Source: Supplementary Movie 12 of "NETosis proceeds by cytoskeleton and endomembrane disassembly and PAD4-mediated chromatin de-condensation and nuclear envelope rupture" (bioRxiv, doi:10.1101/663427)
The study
The authors stimulate mouse and human blood neutrophils and human neutrophil-like dHL-60 cells (HL-60 differentiated with DMSO), and film fluorescently marked cell structures to learn how DNA gets out of the cell.

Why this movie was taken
To test whether microtubule disassembly matters, using taxol, a microtubule-stabilising drug. Live dHL-60 cells express tubulin-mEmerald (green in the merge) and are stained with SiR-DNA (red). Top row: no taxol. Bottom row: 10 µM taxol, given for 1 h before stimulation according to the text. Columns: DIC, tubulin alone, merge of DIC, tubulin and DNA. Bottom-row labels put the first two columns at the coverslip surface (Z = 0 µm) and the merge 3 µm above. "+Ionomycin" marks 4 µM ionomycin; in the first frame it is already shown in the bottom row but not the top, and "+Taxol" is not yet printed. One frame every 2 min; printed clock -52 to 94 min. Zero is a cell-surface event scored by the authors, not drug addition. Scale bar 5 µm.

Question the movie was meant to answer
After ionomycin, what happens to tubulin, cell shape and DNA with and without taxol, and does DNA leave the cell in either case?

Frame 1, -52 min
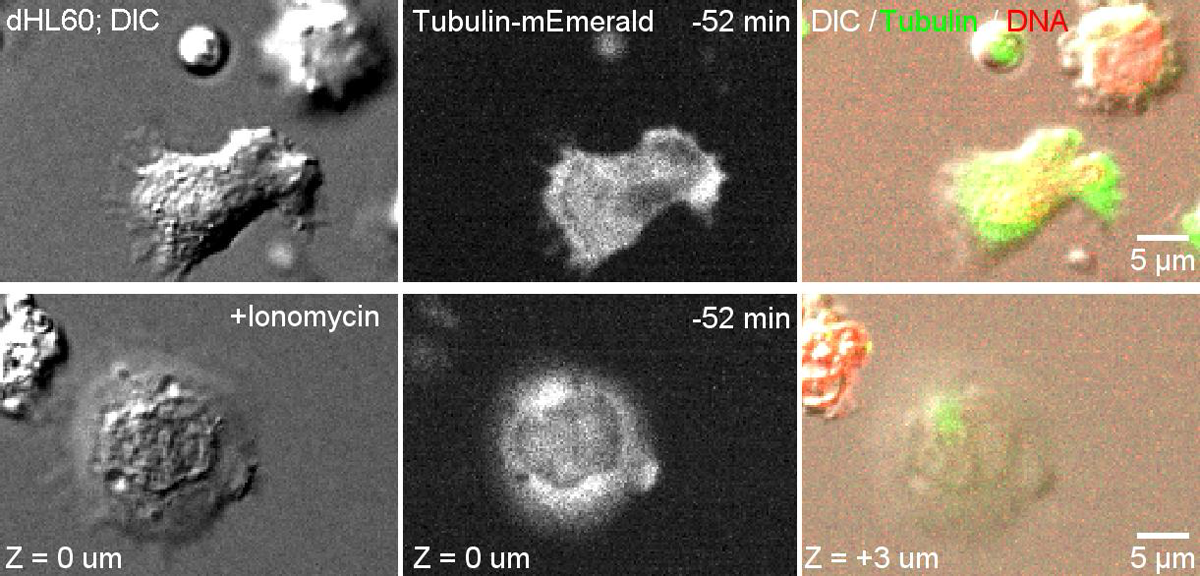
These are neutrophil-like dHL-60 cells, crawling phagocytes with a folded nucleus. Their microtubules normally radiate from a centrosome, organising organelles and helping to keep the cell polarised. Tubulin-mEmerald labels both polymer and free subunits, so disassembly should appear as loss of structure into an even haze rather than loss of signal. Ionomycin lets calcium flood in. In other work this activates PAD4, which citrullinates histones and loosens chromatin, and high calcium also favours microtubule breakdown. Taxol holds tubulin in polymer, which tests whether that breakdown is needed for DNA to escape.

The untreated cell, with ionomycin not yet marked, is adherent and elongated, with fine protrusions or retraction fibres at its edges and tubulin throughout, concentrated at one narrow end; individual microtubules are not resolved. The taxol cell, already in ionomycin, is round and flattened, a granular centre ringed by a thin, smooth margin. Its tubulin forms a bright, uneven peripheral band around a dimmer interior, probably stabilised polymer pushed outward by the nucleus and granules, and a small patch persists 3 µm up. DNA signal overlaps the untreated cell's body but is barely detectable in the taxol cell at +3 µm, perhaps because its nucleus lies below that plane. Neither cell shows DNA outside its borders.

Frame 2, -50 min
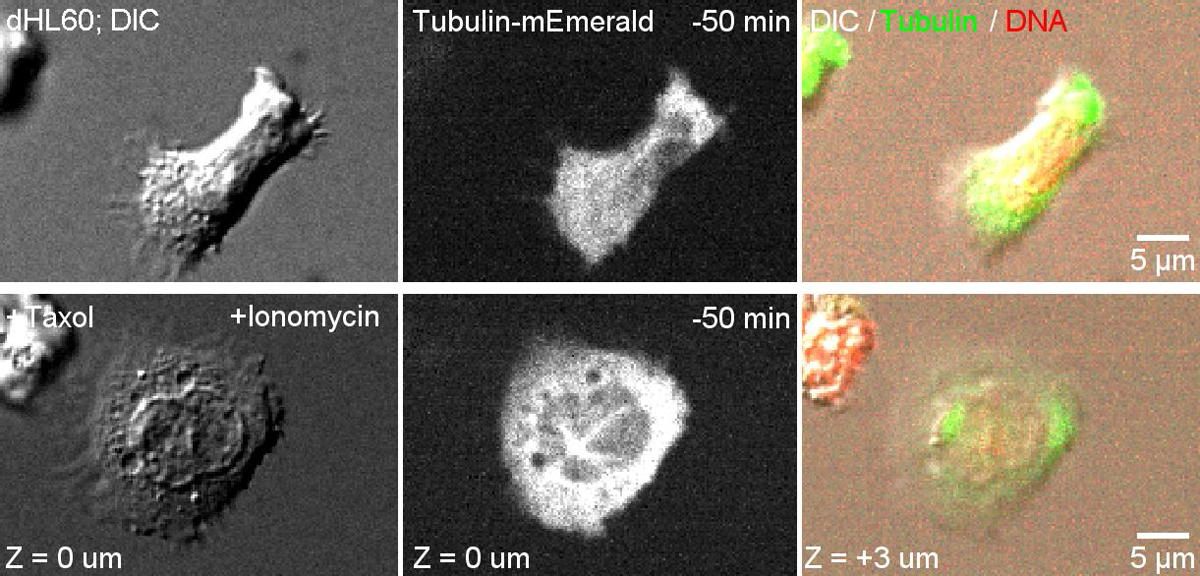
The taxol-treated cell now shows an organised microtubule array: a bright focus sends thick arms between dark lobes that exclude tubulin. The focus is probably the centrosome, with taxol-stabilised bundles running through the clefts of a lobed nucleus, which supports the earlier idea that the nucleus displaces polymer. Small round gaps are probably vacuoles or large granules. The cell's footprint is broader and its tubulin much brighter, but two minutes is short for so much new polymer, so spreading or a shift in focus may have revealed bundles already there. At +3 µm, tubulin patches flank the nuclear region and faint DNA signal is now visible, so the nucleus may reach that plane after all.

The untreated cell stays polarised, drawing its narrow end into a straighter neck. Tubulin there is less concentrated and excluded from a small oval, perhaps a nuclear lobe. This looks like ordinary crawling rather than disassembly. DNA remains inside both cells.

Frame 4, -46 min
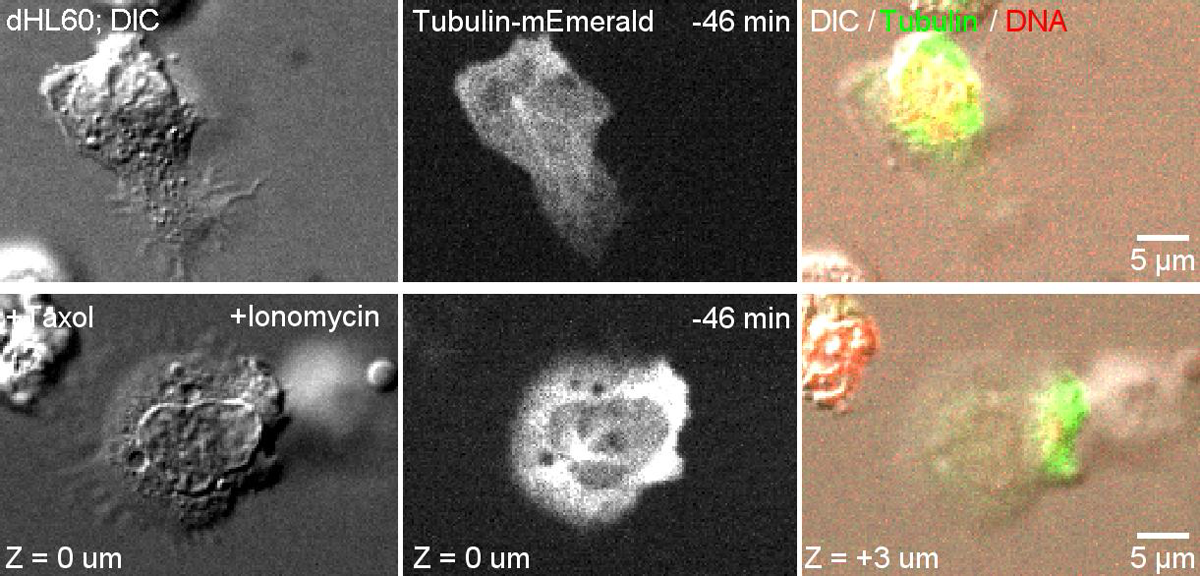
The untreated cell is still a motile phagocyte with an intact cytoskeleton. A bright focus, probably its centrosome, now sits between dark patches likely to be nuclear lobes, and thin filaments run from it into the narrow extension. This supports ordinary crawling over disassembly. The cell advanced several micrometres between -50 and -48 min; the later jump, with different neighbours, looks like a re-centred field. DNA stays within the thicker body.

The taxol-treated cell has become asymmetric at one edge. Tubulin there forms a jagged, bright bulge and, at -46 min, a strong patch 3 µm up, so that margin has probably lifted and thickened, carrying polymer with it. A blurred round body appeared beside it: perhaps a bleb or shed vesicle, which calcium entry can provoke, or just a passing cell. The internal arms are rearranged and less clearly radial, but tubulin remains structured. The nuclear border is crisper, with no clear DNA escape.

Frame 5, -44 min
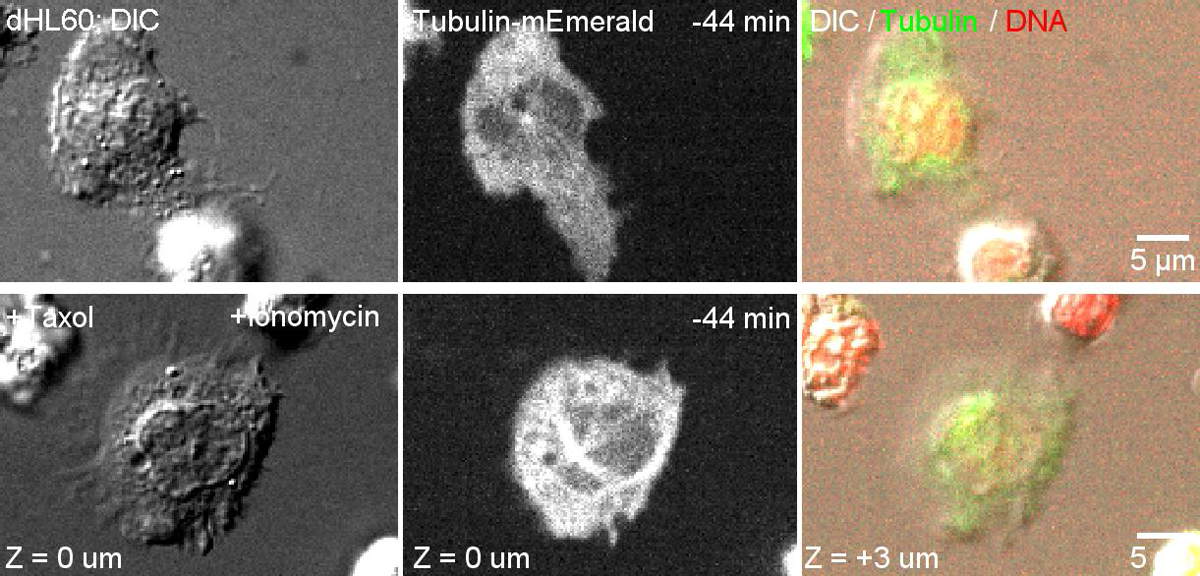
The taxol-treated cell has spread its raised margin back onto the coverslip, so the bulge was a reversible shape change, not a step toward rupture. The strong tubulin patch 3 µm up at that edge is gone. The margin is now flat with short spikes, probably actin-driven protrusions or retraction fibres. Beneath, thick tubulin bundles bend sharply around a dark nuclear lobe. Such rearrangement with the bundles intact is what taxol-stabilised polymer should allow: motors and cell spreading can move it while calcium fails to dissolve it. The blurred body has left its side and a DNA-stained cell now lies nearby, which favours a passing cell over a shed vesicle.

The untreated cell, still without marked ionomycin, keeps its bright centrosome-like focus beside dark nuclear lobes and its tubulin-filled tail. The body has broadened, and filaments in the tail are less distinct, a change too small to call disassembly. A neighbour has moved beside the tail. DNA remains within both cells.

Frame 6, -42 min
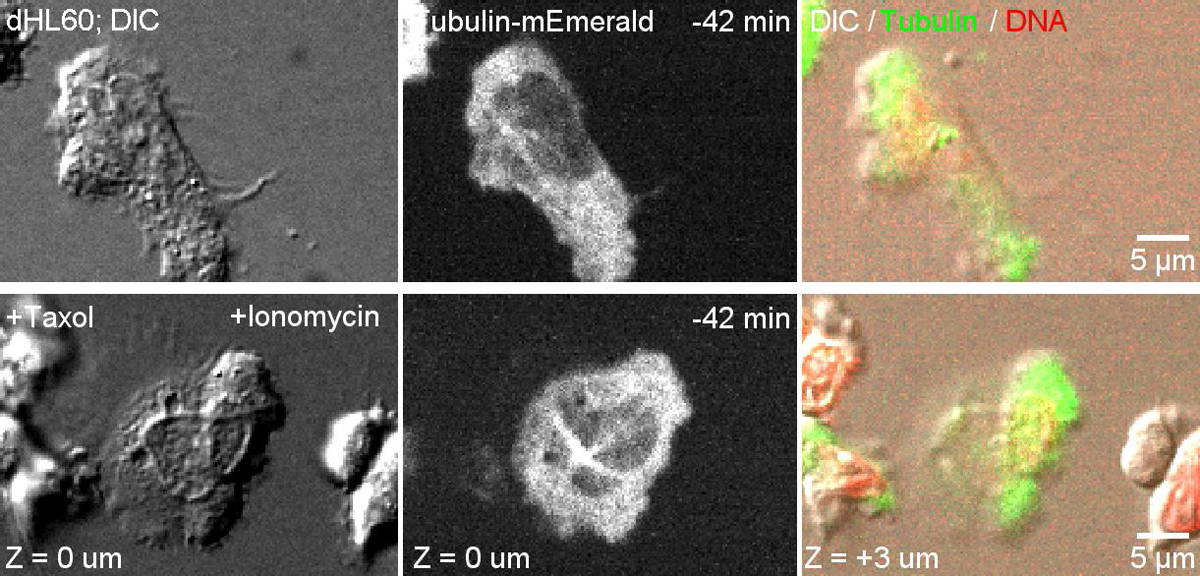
The taxol-treated cell has lifted the same margin again, so this edge is cycling between spreading and rounding up rather than moving steadily toward rupture. The upper right side now forms a raised lobe, and tubulin is strong there 3 µm up, while the opposite side stays thin. Actomyosin contraction or a new protrusion is probably pushing cytoplasm into the lobe. Underneath, thick bundles again converge on a bright focus between nuclear lobes, so taxol-stabilised polymer has survived both shape changes despite ionomycin. DNA lies within the thickened half, with no sign of escape.

The untreated cell has stretched out, its nucleus apparently drawn into a longer oval with a bright tubulin strand along one side. Tubulin is dense in both ends in the merge, suggesting both are thick. A long side fibre carries faint tubulin, probably a retraction fibre left as the body narrowed. Its array is remodelled but not dissolved, and its DNA remains inside.

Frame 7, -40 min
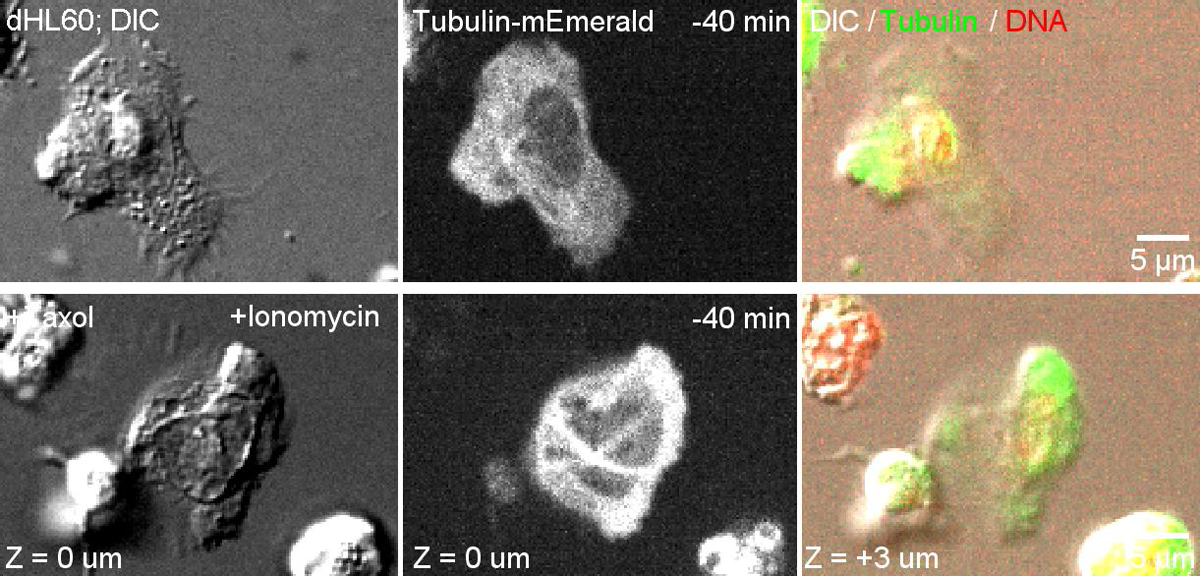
The untreated cell has pulled in its long axis and flattened most of its body, as a crawling phagocyte can when its rear retracts and its front respreads. The formerly dense tail end is now broad, thin and fringed with fine fibres, with little tubulin signal in the merge. Cytoplasm is instead piled into a side lobe rich in tubulin. The nucleus stands up as a compact mound, matching the DNA signal and a sharper tubulin-free oval. Microtubule strands remain: one skirts the nucleus and others run from beside it into the tail end, so the array has been rearranged with the cell shape rather than dissolved. Ionomycin is still unmarked here.

The taxol-treated cell has narrowed slightly and kept its raised lobe, so that edge did not respread this time. Its thick bundles stand out more clearly, curving between and around the nuclear lobes beneath a bright peripheral band. Stabilised polymer is probably being packed around the nucleus as the cell contracts. DNA remains inside both cells.

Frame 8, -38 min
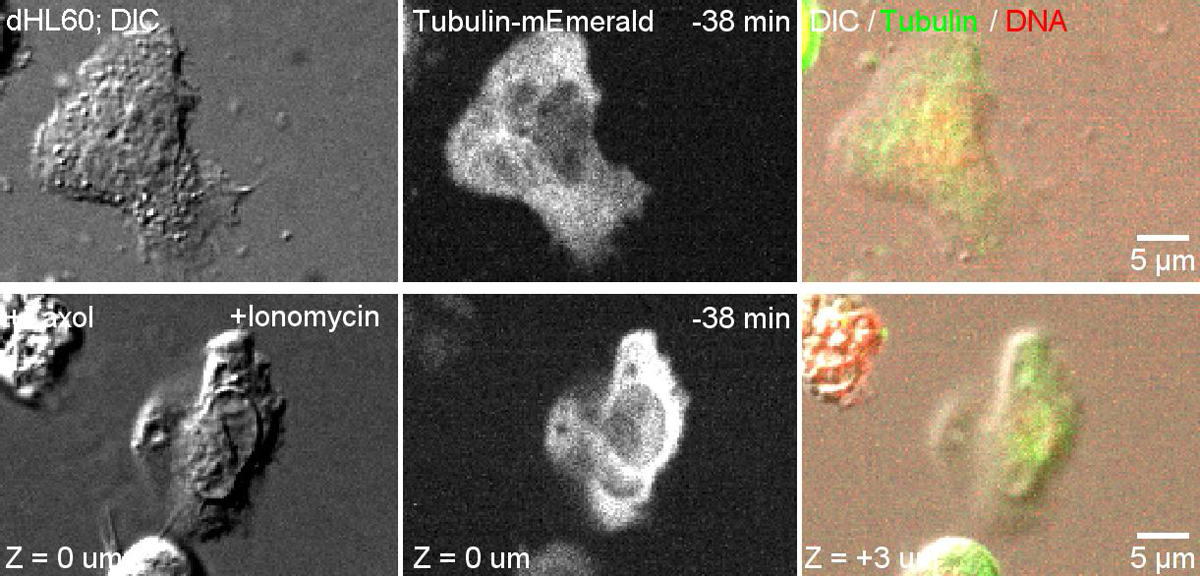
The taxol-treated cell has contracted sharply along one side, leaving a small side lobe joined to the body by a thin sheet, while its raised end has narrowed into a blunt projection. This is probably actomyosin pulling in part of the footprint while the lobe stays adherent. Its microtubules have been repacked rather than dissolved: the separate curving bundles have merged into a bright band around an oval nuclear region, with a strand crossing toward the side lobe. At +3 µm, tubulin has faded in the projection and now lies mostly beside the nucleus, so that end has probably sunk. The nuclear outline stays crisp, with a deep groove that may be a cleft between lobes.

The untreated cell has spread its tubulin-rich side lobe flat and its nuclear mound has sunk, so the piling up was transient. Several tubulin-free lobes and a faint ring-like texture have reappeared, which argues against progressive disassembly. DNA remains inside both cells.

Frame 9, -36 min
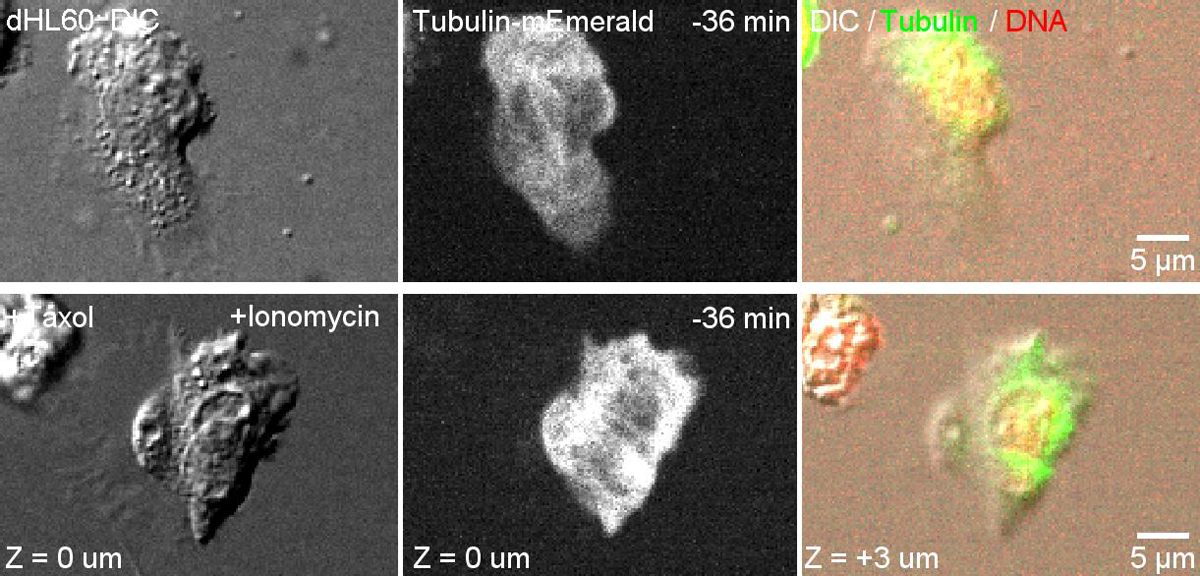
The taxol-treated cell has respread, so its sharp contraction was another reversible cycle. The blunt projection has opened into a broad margin with short spikes, probably actin-driven, while the opposite end has tapered to a point, perhaps a retracting rear. Tubulin now fills the thin bridge to the side lobe, so cytoplasm and probably polymer have flowed back into it. The compact band has spread into thick, uneven patches around dark nuclear lobes. At +3 µm, strong tubulin flanks a clearer DNA signal confined within a crisp nuclear outline. The nucleus has probably been lifted, or its upper part brought into focus, rather than opened.

The untreated cell has withdrawn its broad side lobe and spiky extension, becoming narrower, with its DNA in a thicker end and a thin sheet at the other. A bright tubulin strand runs between nuclear lobes, so its array stays organised as the cell changes shape. DNA remains inside both cells.

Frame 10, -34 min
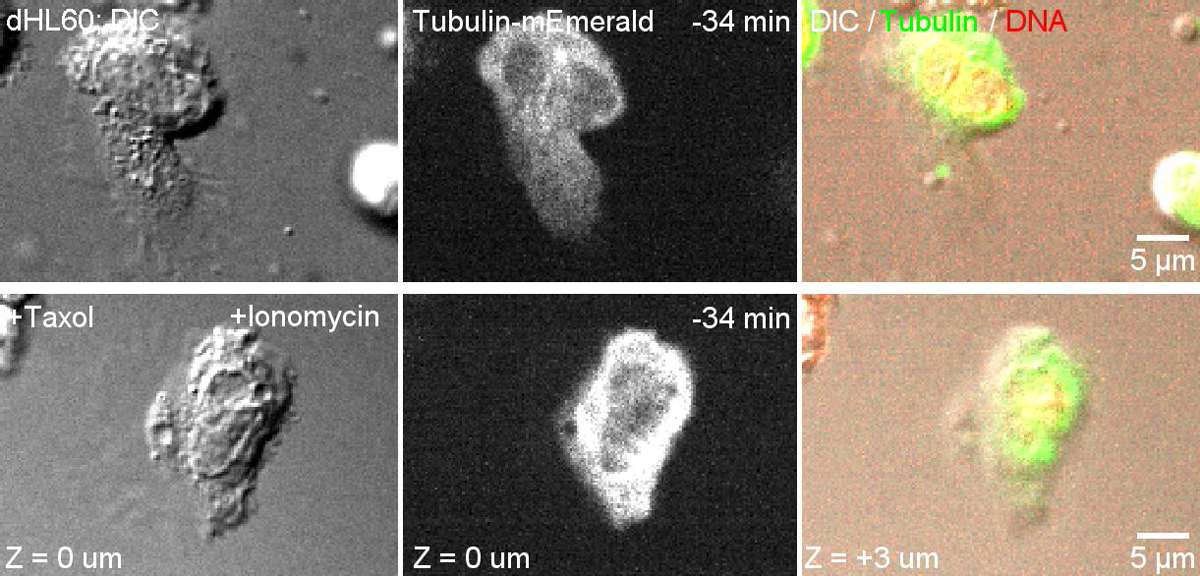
The taxol-treated cell has contracted again and gathered its tubulin into a thick, nearly continuous band around the nuclear lobes, much as at -38 min. Actomyosin is probably drawing in the spiky margin, now narrower and rounded. Taxol-held polymer can be pushed aside and compacted by this, but the band is bright to the limit of the display, so it may also contain free subunits in thicker cytoplasm. Tubulin has largely left the side lobe, so the earlier refilling was temporary. The tapered end has become blunter and stays rich in tubulin. At the coverslip, the nuclear region shows curved folds, but 3 µm up its outline and DNA signal are weaker. The nucleus has probably settled lower, since no DNA appears outside it.

In the untreated cell, the nucleus resolves into two plump lobes, seen as matching tubulin gaps and DNA-positive mounds, with a tubulin-rich strand between them. The thin tail carries dimmer, more even tubulin. With the perinuclear array still structured, this looks like continued shape change rather than disassembly.

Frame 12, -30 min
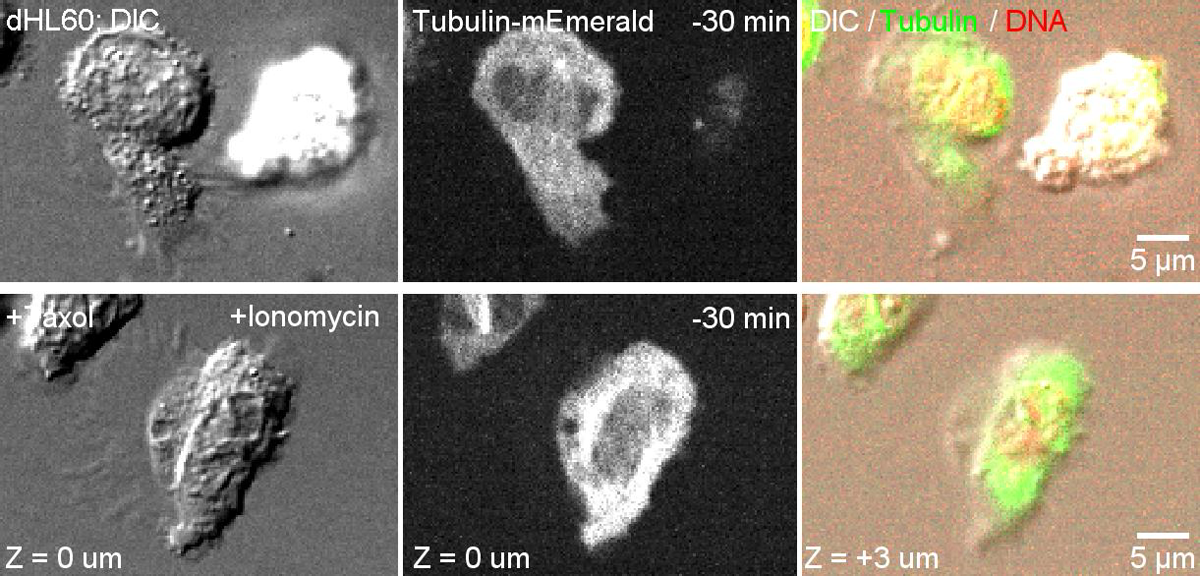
The taxol-treated cell has lengthened and gathered its microtubules into a straighter bundle beside the nucleus. The nearly closed band has opened into a bright strand between nucleus and side lobe, along a sharp new surface ridge. Stiff, stabilised polymer is probably propping up the cell surface, although a membrane fold could also make the ridge. A taxol-treated neighbour that has crawled in carries a similarly straight, bright bundle, which favours a drug effect. Tubulin has refilled the side lobe around a small vacuole-like gap. At +3 µm it now fills both ends of the cell, the tapered end first, so both have probably thickened around the central DNA.

The untreated cell has rounded its body and thickened its tail, where granules stand out and tubulin now reaches the merge plane. A small bright focus persists beside the nuclear lobes, so its array is still organised. A tall neighbour has arrived beside the tail, possibly touching its fine fibres. DNA remains inside both tracked cells.

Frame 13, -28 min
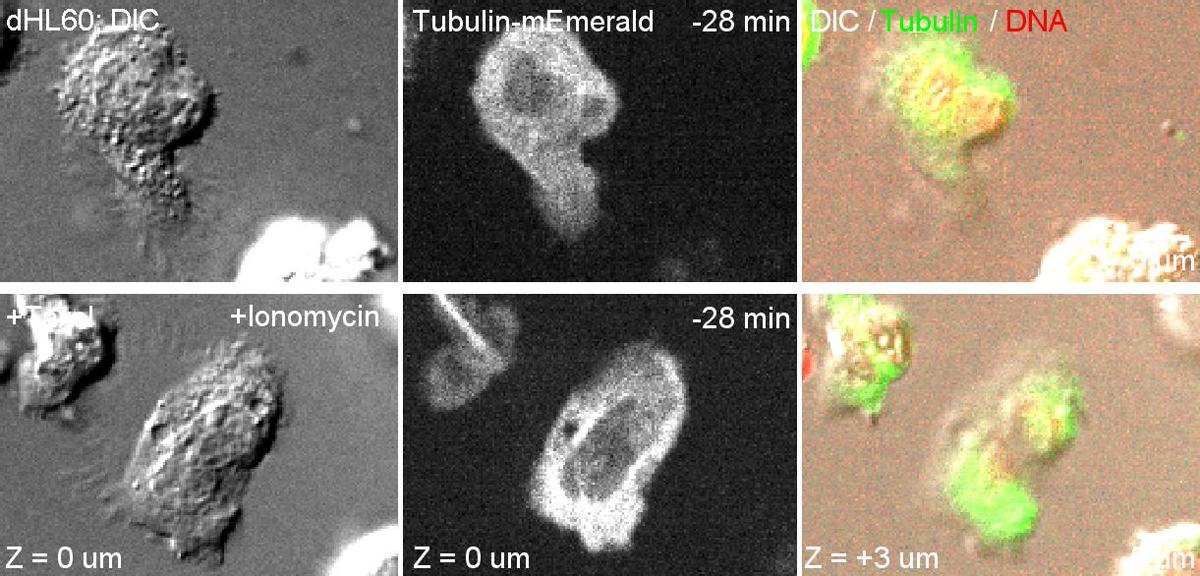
The taxol-treated cell has flattened and widened without giving up its microtubule bundles. Its tapered end has spread into a broad, ragged, tubulin-rich margin, and the side lobe has merged back into the body, still carrying the vacuole-like gap. The sharp surface ridge has vanished while the straight bundle remains, now part of an elongated ring around the nucleus. That makes a membrane fold likelier than my earlier idea of stiff polymer propping up the surface. At +3 µm, tubulin splits into two mounds with a dip between them, so the middle has probably sunk as the ends stayed thick. The neighbour has moved and rounded yet keeps its long, straight bundle, as expected of stabilised polymer.

The untreated cell has shortened and thinned its tail and pushed one nuclear lobe into a side bulge, seen as a tubulin gap with overlapping DNA signal. Its bright focus is no longer distinct and tubulin looks more even, but a small movement of the centrosome out of the imaged plane would do the same. The tall neighbour has moved off. DNA remains inside both cells.

